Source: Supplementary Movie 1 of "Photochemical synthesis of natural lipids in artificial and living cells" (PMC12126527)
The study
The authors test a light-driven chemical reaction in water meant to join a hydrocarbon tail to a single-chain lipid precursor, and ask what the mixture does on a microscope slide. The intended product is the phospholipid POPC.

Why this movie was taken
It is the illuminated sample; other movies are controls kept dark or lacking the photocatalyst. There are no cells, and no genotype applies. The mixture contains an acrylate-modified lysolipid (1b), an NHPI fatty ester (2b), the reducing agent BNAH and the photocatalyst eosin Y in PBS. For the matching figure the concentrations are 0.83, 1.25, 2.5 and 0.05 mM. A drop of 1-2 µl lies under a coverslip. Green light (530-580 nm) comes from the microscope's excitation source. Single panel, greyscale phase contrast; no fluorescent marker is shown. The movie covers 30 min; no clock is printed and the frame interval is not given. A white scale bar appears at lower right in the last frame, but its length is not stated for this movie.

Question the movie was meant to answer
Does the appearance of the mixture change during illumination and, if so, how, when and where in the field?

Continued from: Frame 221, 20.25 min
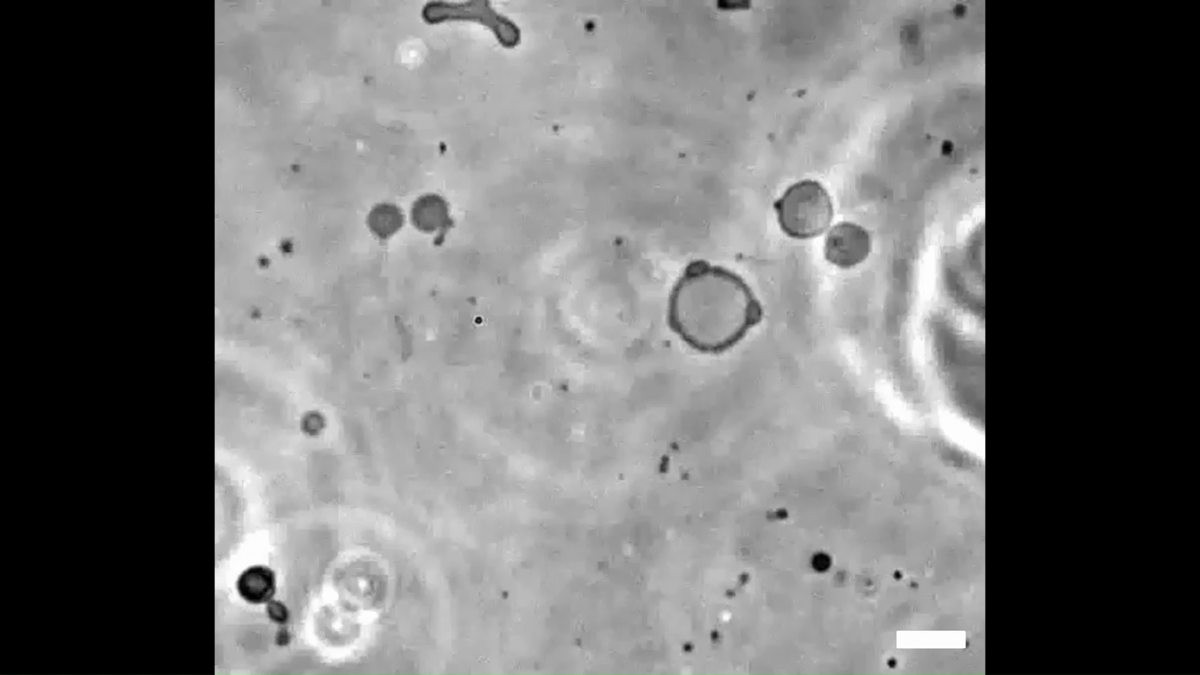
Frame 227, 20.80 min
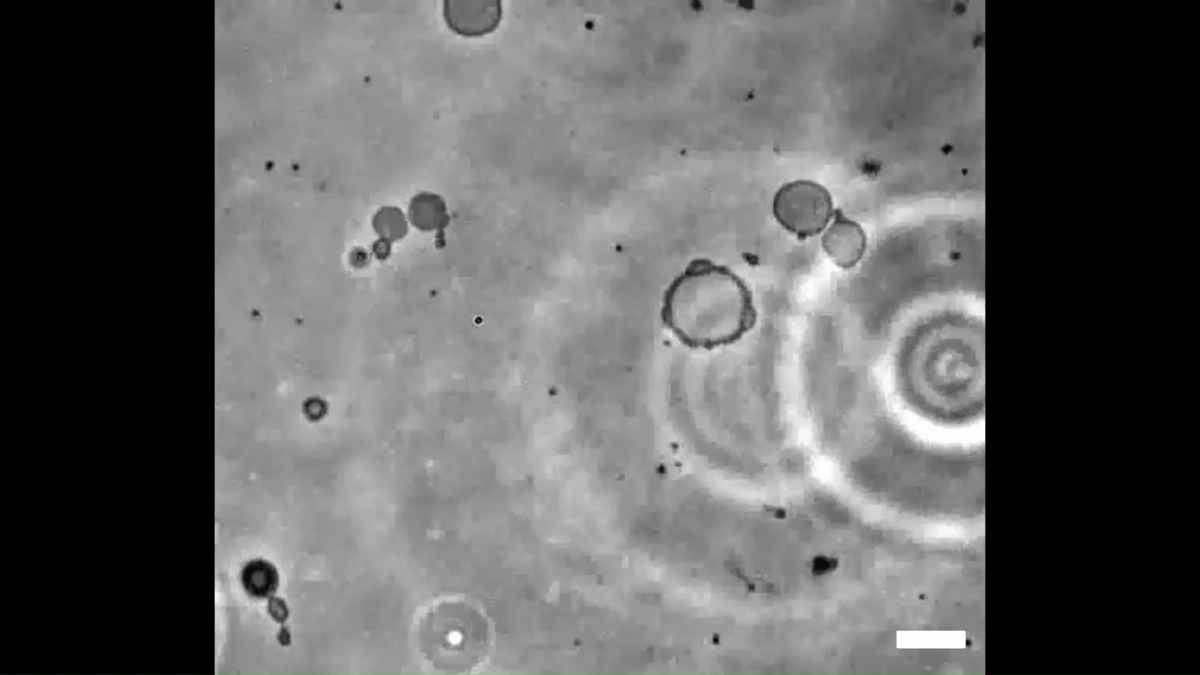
The top-edge body now follows its three-armed neighbour into a rounded shape, so the starfish-to-disc switch is a repeatable behaviour of these soft bodies. It is still branched at 20.34 min, rounded by 20.43 min and remains so, with no intermediate caught in roughly 5 seconds. That is too fast to need much new lipid. A gradual drift in leaflet area or enclosed volume probably brings each body to a tipping point. Because this switch comes about 20 seconds after the first, I would soften "individual rather than field-wide": a shared drift could act on bodies with different thresholds. The field edge cuts the body, so area cannot be compared.

The first body to round up looks paler and egg-shaped at 20.80 min. Its lumen may be opening, but it overlaps a drifting diffraction halo, so this is not secure. Two small rings appear below the left disc of the upper-left pair, probably including a particle that drifted in rather than buds.

The beaded compartment does not widen, though its rim looks more scalloped.

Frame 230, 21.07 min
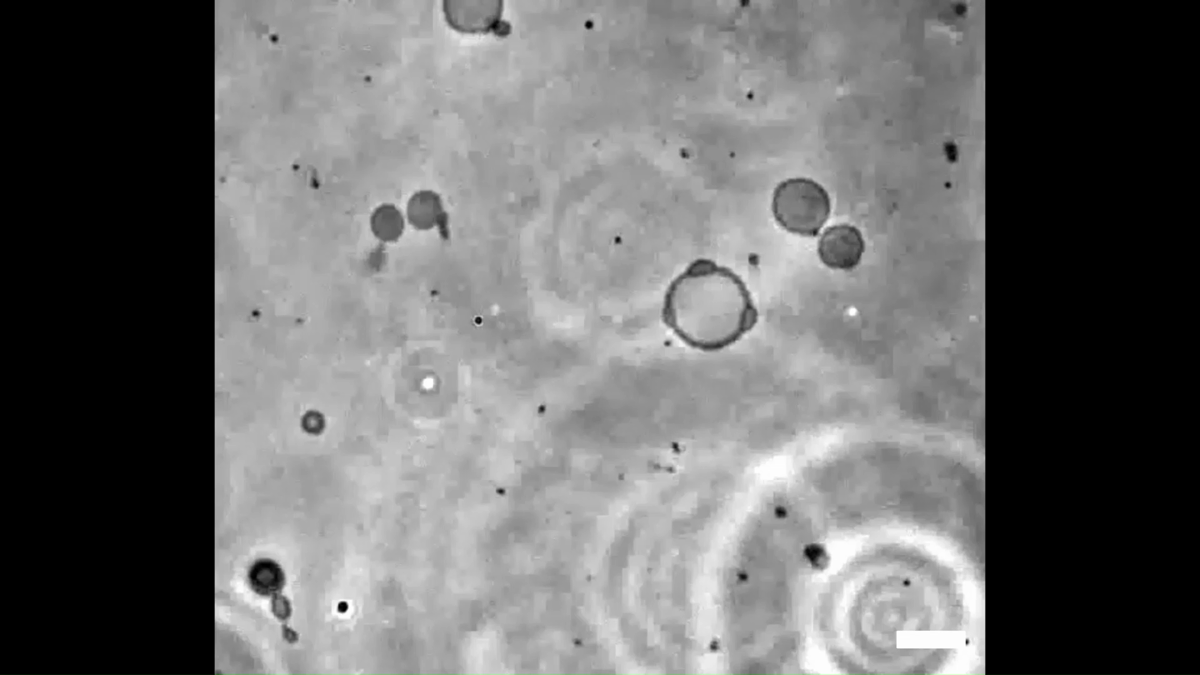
The newly rounded bodies hold their shape for now: the first has stayed compact for about a minute, the top-edge body for roughly 40 seconds. That suits a low-energy form, but the first body was also a disc for a while before it last grew arms, so this interval cannot show that the round state is final. The first is evenly grey again by 20.89 min, so I withdraw the possible lumen opening; its paleness came from the overlapping halo.

What still moves is mostly the attached material. A small dark bead sits on the top-edge body from 20.89 min onward; it may be a leftover arm or bud, or a captured particle. On the right disc of the upper-left pair, a beaded tail becomes a smoother rod, swings outward by 20.98 min and then down, as a flexible lipid tether would.

The beaded compartment's fine scallops disappear by 20.89 min without measurable widening, leaving three main bulges. Small rim folds may have relaxed into the wall, though focus could contribute. New lipid addition is not resolvable over these 16 seconds.

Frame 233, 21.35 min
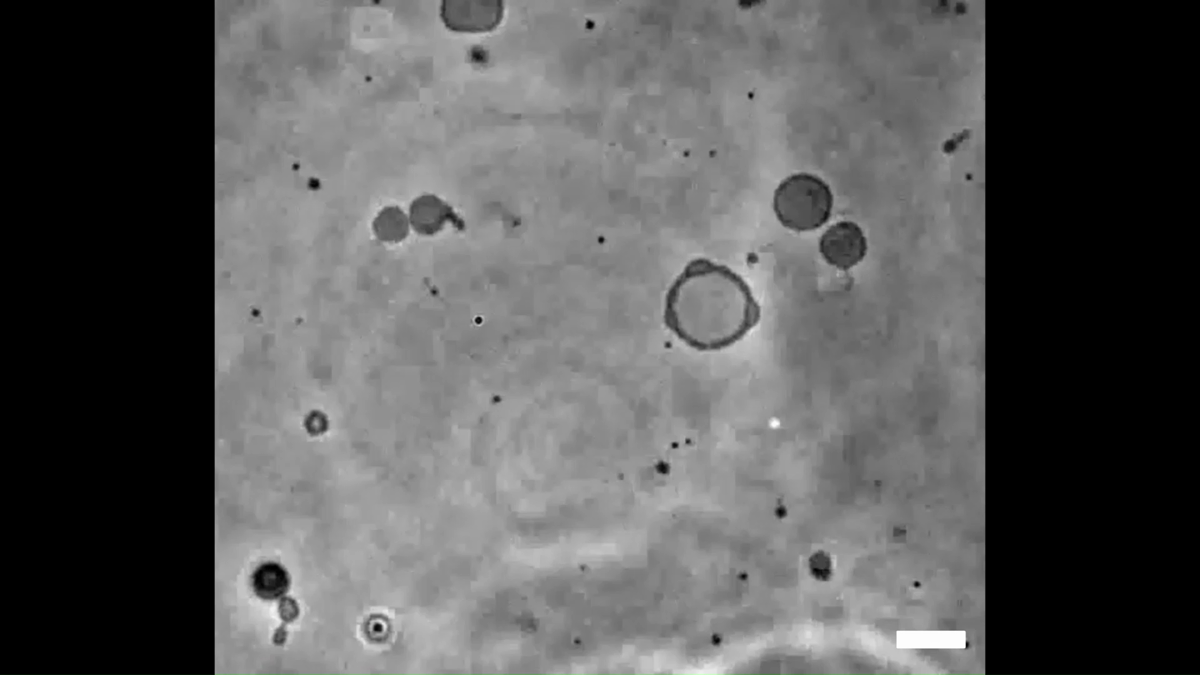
The bodies keep their overall forms while their attachments flex, so this looks like thermal and flow-driven motion of soft lipid structures with no resolvable synthesis over about 17 seconds. Below the dense lower-left sphere, the outer of two beads swings from one side to the other while the chain stays intact, as pearls on a flexible lipid neck would. The rod on the right disc of the upper-left pair also swings outward; the two discs come into contact without visible fusion.

The top-edge body stays compact, but its lower edge flattens, so it is still deformable. Its bead is faint at 21.17 min and gone by 21.26 min. A blurred particle below it at 21.35 min could be that bead detached, but a passing particle is equally possible.

The beaded compartment does not widen, yet its rim looks thicker and more angular again. I would therefore withdraw the idea that its fine folds merged into the wall; undulation or focus explains them better.

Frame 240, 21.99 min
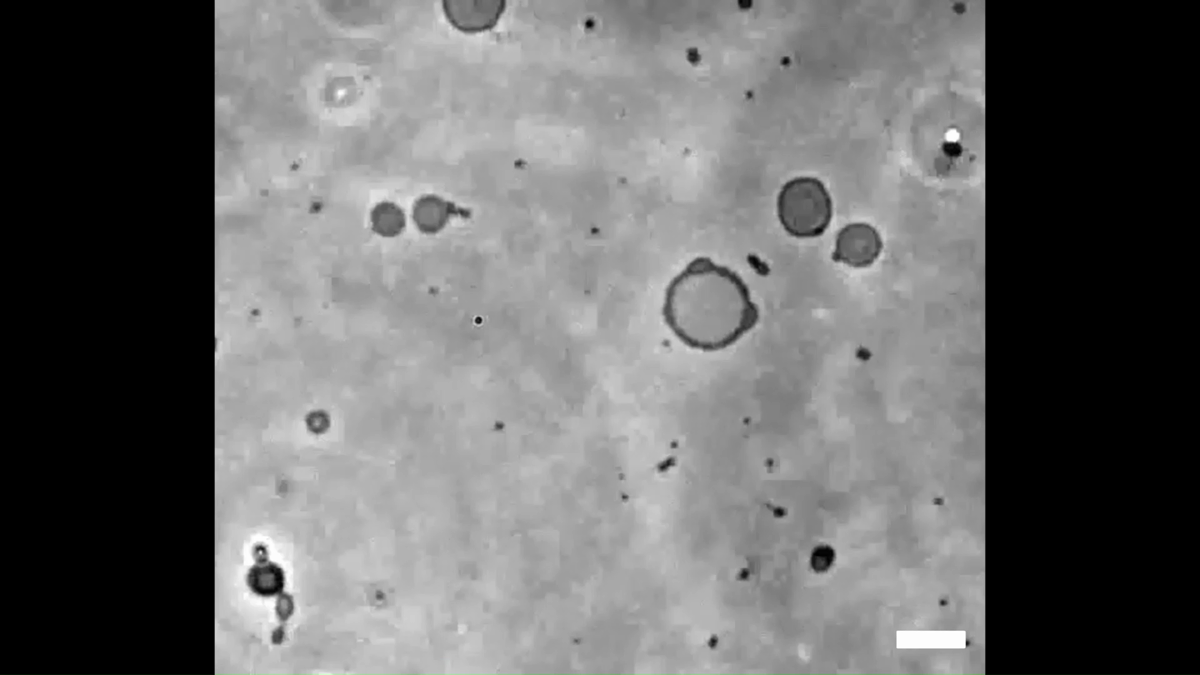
Small glass-bound particles that had stayed compact now gain short appendages, so the structural change may be reaching more anchors. Below the beaded compartment, one particle is two-lobed by 21.72 min and then pivots in place. Its lower-right neighbour shows a thin tail at 21.72, 21.90 and 21.99 min, pointing in different directions, as a flexible tether might. The particle beside the compartment doubles at 21.90 min and is a short rod by 21.99 min. These could be early lamellar outgrowths fed by new POPC, but small particles drift close to the central one, so capture is at least as likely.

The upper-left discs part cleanly by 21.99 min, so their contact was reversible and not fusion. The top-edge body alternates between flattened and rounded, consistent with a soft membrane. At lower left, a drifting haloed particle reaches the dense sphere by 21.72 min and lies above it at 21.99 min; attachment is unproven.

The beaded compartment does not widen. Its left bead fades again, which focus or rotation could explain.

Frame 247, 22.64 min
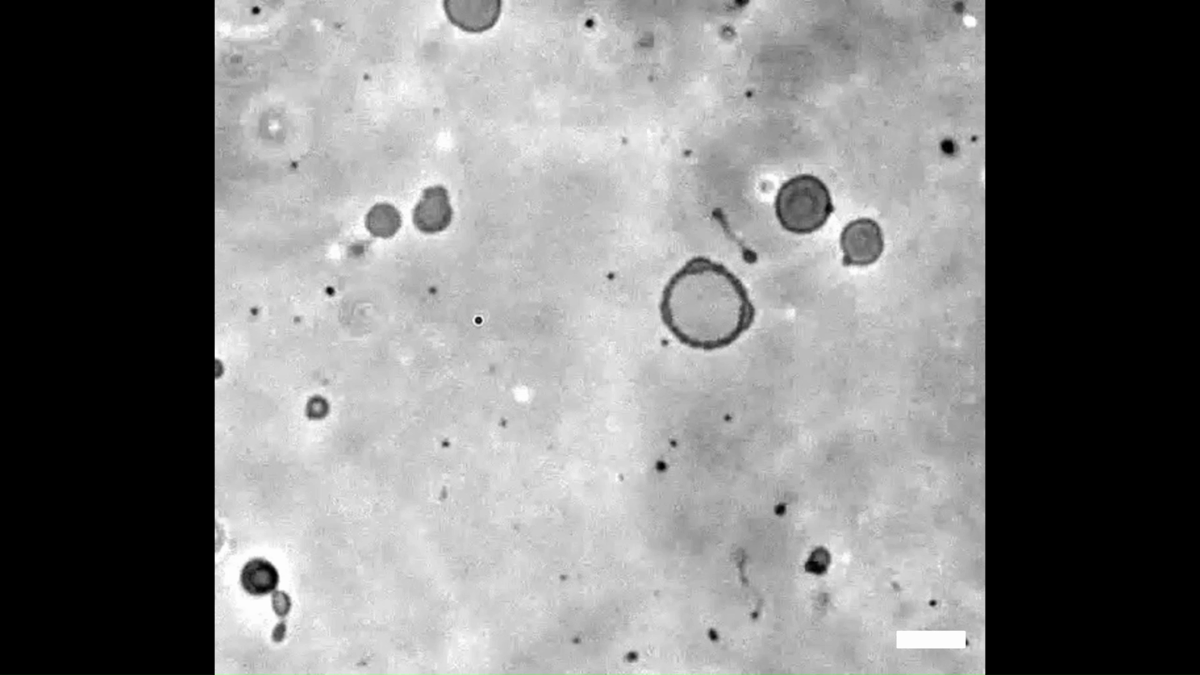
Small glass-bound particles now draw out thin, flexible tethers, which favours lamellar outgrowth over the capture I preferred in the last note. The rod beside the beaded compartment becomes a dumbbell by 22.09 min, looks compact around 22.45 min, and by 22.64 min is two beads joined by a fine thread, about twice the rod's length. Tilting may have hidden part of it, and flow on the free bead could be doing the pulling. Near the lower right, another particle carries a wavy filament from 22.36 min. Hydrating lipid, perhaps including new POPC, would supply such threads.

The opposite happens on the right disc of the upper-left pair: its rod shortens into a broad lobe by 22.18 min and the body stays pear-shaped, so the disc is probably taking tether membrane back.

A faint concentric ring shows inside the former egg-shaped disc, and also inside its smaller neighbour. It was faintly present earlier, so a shared dimple or an optical edge effect is likelier than a newly nested vesicle. The haloed particle left the dense sphere by 22.09 min, so it had not attached. The compartment does not widen measurably.

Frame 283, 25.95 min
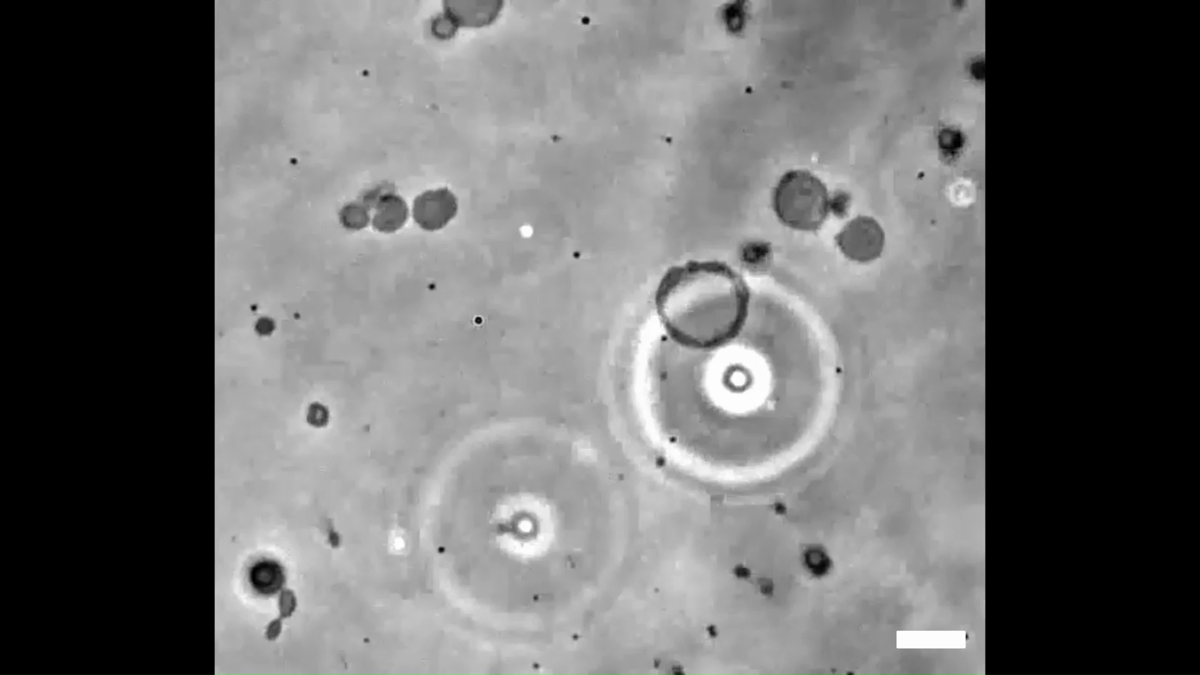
Small bodies are now visibly growing, while the larger ones remodel through attached buds and chains. The two-bead thread beside the compartment looks compact by 22.73 min; that body then swells to more than twice its projected area by 25.95 min. A dark particle near the right edge almost doubles its area and starts to show a pale centre. The tiny bead between the former egg-shaped disc and its neighbour also becomes bulky by 25.31 min. New POPC could feed this growth, with capture and hydration as alternatives. Because the thread does not re-extend, I would temper the outgrowth reading: tethers can retract, though tilting may hide some. The anchor below the compartment also shows a thin filament at times and then looks compact.

A bead on the top-edge body, visible by 23.01 min, becomes a pale-centred ring and stays attached to the end. It is probably a bud opening around water, though it may have been captured first. The left disc of the upper-left pair has a blurred dark body nearby at 23.19 min and carries a chain of small bodies by 23.37 min. The chain stretches into beads by 25.40 min and is blurred again at 25.95 min, showing flexible linkage; capture is a likely source.

The compartment barely widens, by only 1-2%; its bulges change around the rim. The large ringed bodies drifting past are out of focus, not giant vesicles.

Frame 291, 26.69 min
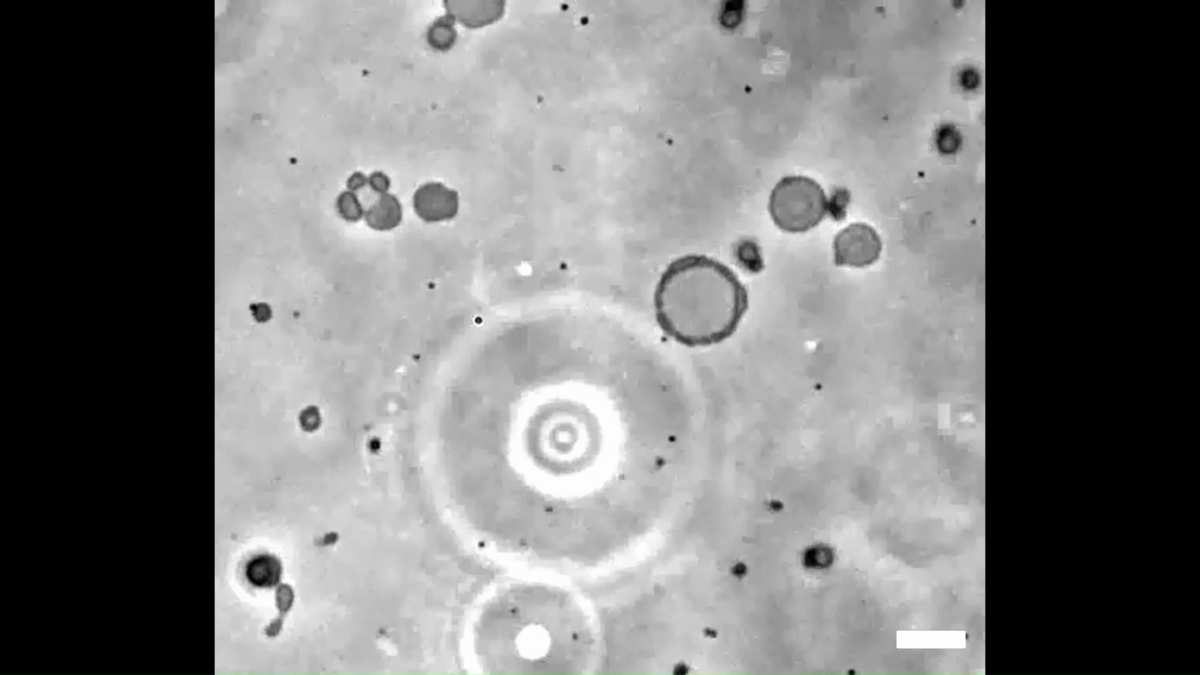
Soft lipid bodies are still rearranging through their attachments, with no growth resolvable over these 44 seconds. At the upper left, the blurred mass on the left disc resolves by 26.13 min into two small rings that bridge that disc and its smaller neighbour, making an arc of four bodies around a pocket of buffer. The arc persists to 26.69 min, so the bodies are probably linked vesicles or buds that swung into the focal plane. Separate rims argue against fusion, but whether membrane necks or simple adhesion join them is unresolved.

The ring that had adjoined the top-edge body pulls slightly away by 26.41 min and shows a small bead of its own; at 26.69 min a small pale link again lies between ring and parent. A rotating bud on a thin neck would do this.

The small anchor below and to the right of the beaded compartment shows a fine thread at 26.60 min and looks compact again at 26.69 min, as a flexible tether would.

The compartment keeps its width while its rim bulges look flatter. The gap in its lower wall at 26.04-26.32 min is a passing halo, not rupture. The former egg-shaped disc again shows a faint concentric ring.

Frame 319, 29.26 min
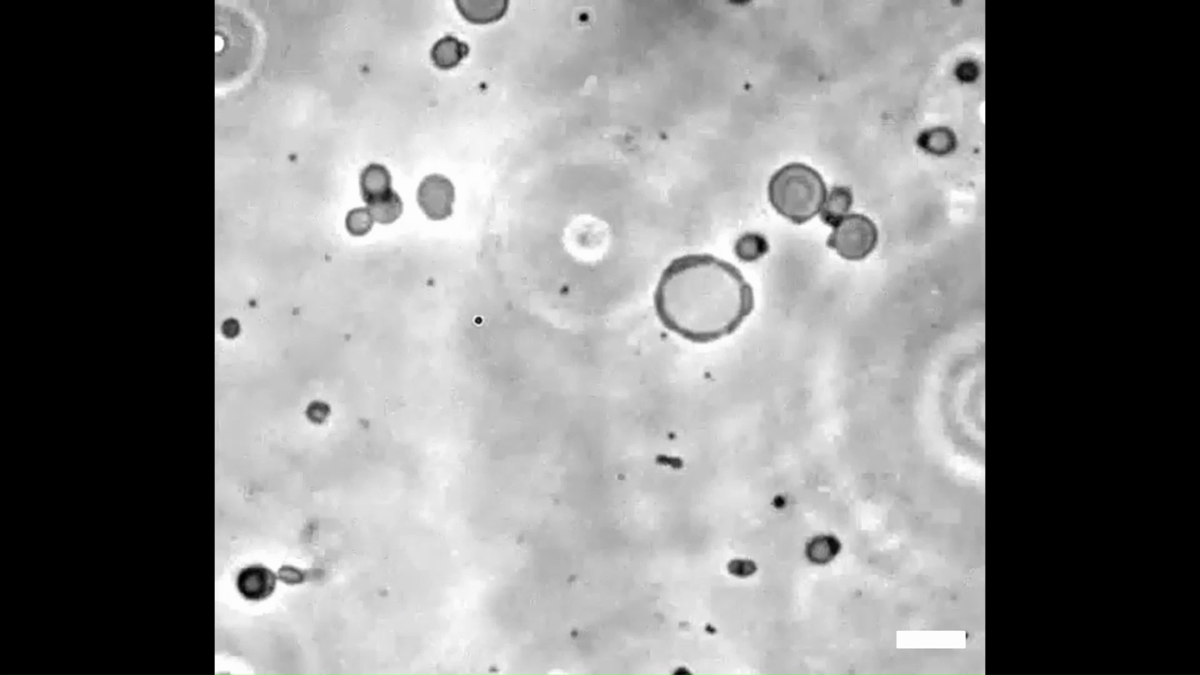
The lipid bodies keep rearranging, and some of the small ones keep enlarging. Near the right edge, a dark body gains about half again in projected area by 29.08 min and opens into a dark-capped ring with a pale centre; the body beside the compartment likewise shows a clearer pale lumen. Lipid added to the wall and water taken up inside would both fit.

The ring that adjoined the top-edge body lies apart across a clear gap from about 27.1 min and carries a small bead of its own. Fission is plausible, and vesicles that make phospholipid are known to release buds this way (PMC6336860), but it stays nearby, so a neck too thin to resolve may remain.

At the upper left, the four-body arc folds up at 27.52-27.61 min, and only three bodies are distinct from 27.70 min onward. Two small vesicles may have fused, though a dark overlap suggests stacking could hide one.

The anchor at the lower right extends a beaded thread about one scale bar long by 27.98 min, then shortens into a bulkier two-lobed body, so such tethers may be reversible lipid stores.

The former egg-shaped disc's inner ring looks clearer; it stays roughly concentric, which suits a dimple or a focus effect better than a free nested vesicle. The beaded compartment becomes slightly oval with at most 1-2% widening, keeping its pale lumen.

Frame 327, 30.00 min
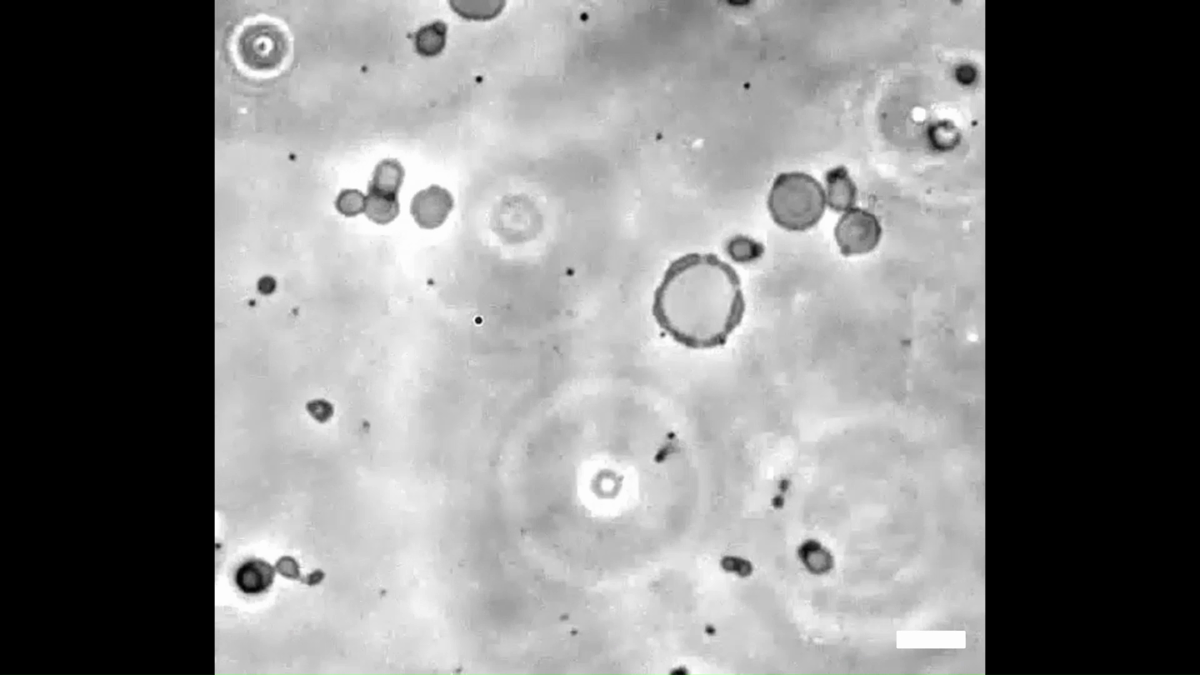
The lipid bodies end the illuminated half-hour still mobile and linked, with no resolvable growth in this last 44 seconds. Between the former egg-shaped disc and its neighbour, a small ringed body turns so that its dark bead swings from one side by 29.54 min to the opposite side by 29.63 min, as an attached bud would. The dense lower-left sphere keeps its chain, and the three upper-left bodies stay separate.

The rod on the anchor below the beaded compartment pivots, looks like a dot at 29.91 min and returns faintly by 30.00 min, which fits tilting better than retraction. I would therefore soften my claim that tethers are reversible lipid stores.

The compartment is round again by 29.36 min; the oval shape was transient. Its rim still encircles the pale lumen, but thick and thin segments alternate and phase contrast cannot show whether it is sealed.

Overall, compact particles gave way to rings, discs and vesicle-like bodies at scattered sites, and many swelled in place. That fits light-driven POPC synthesis, but ruling out hydration needs the controls and chemical analysis.

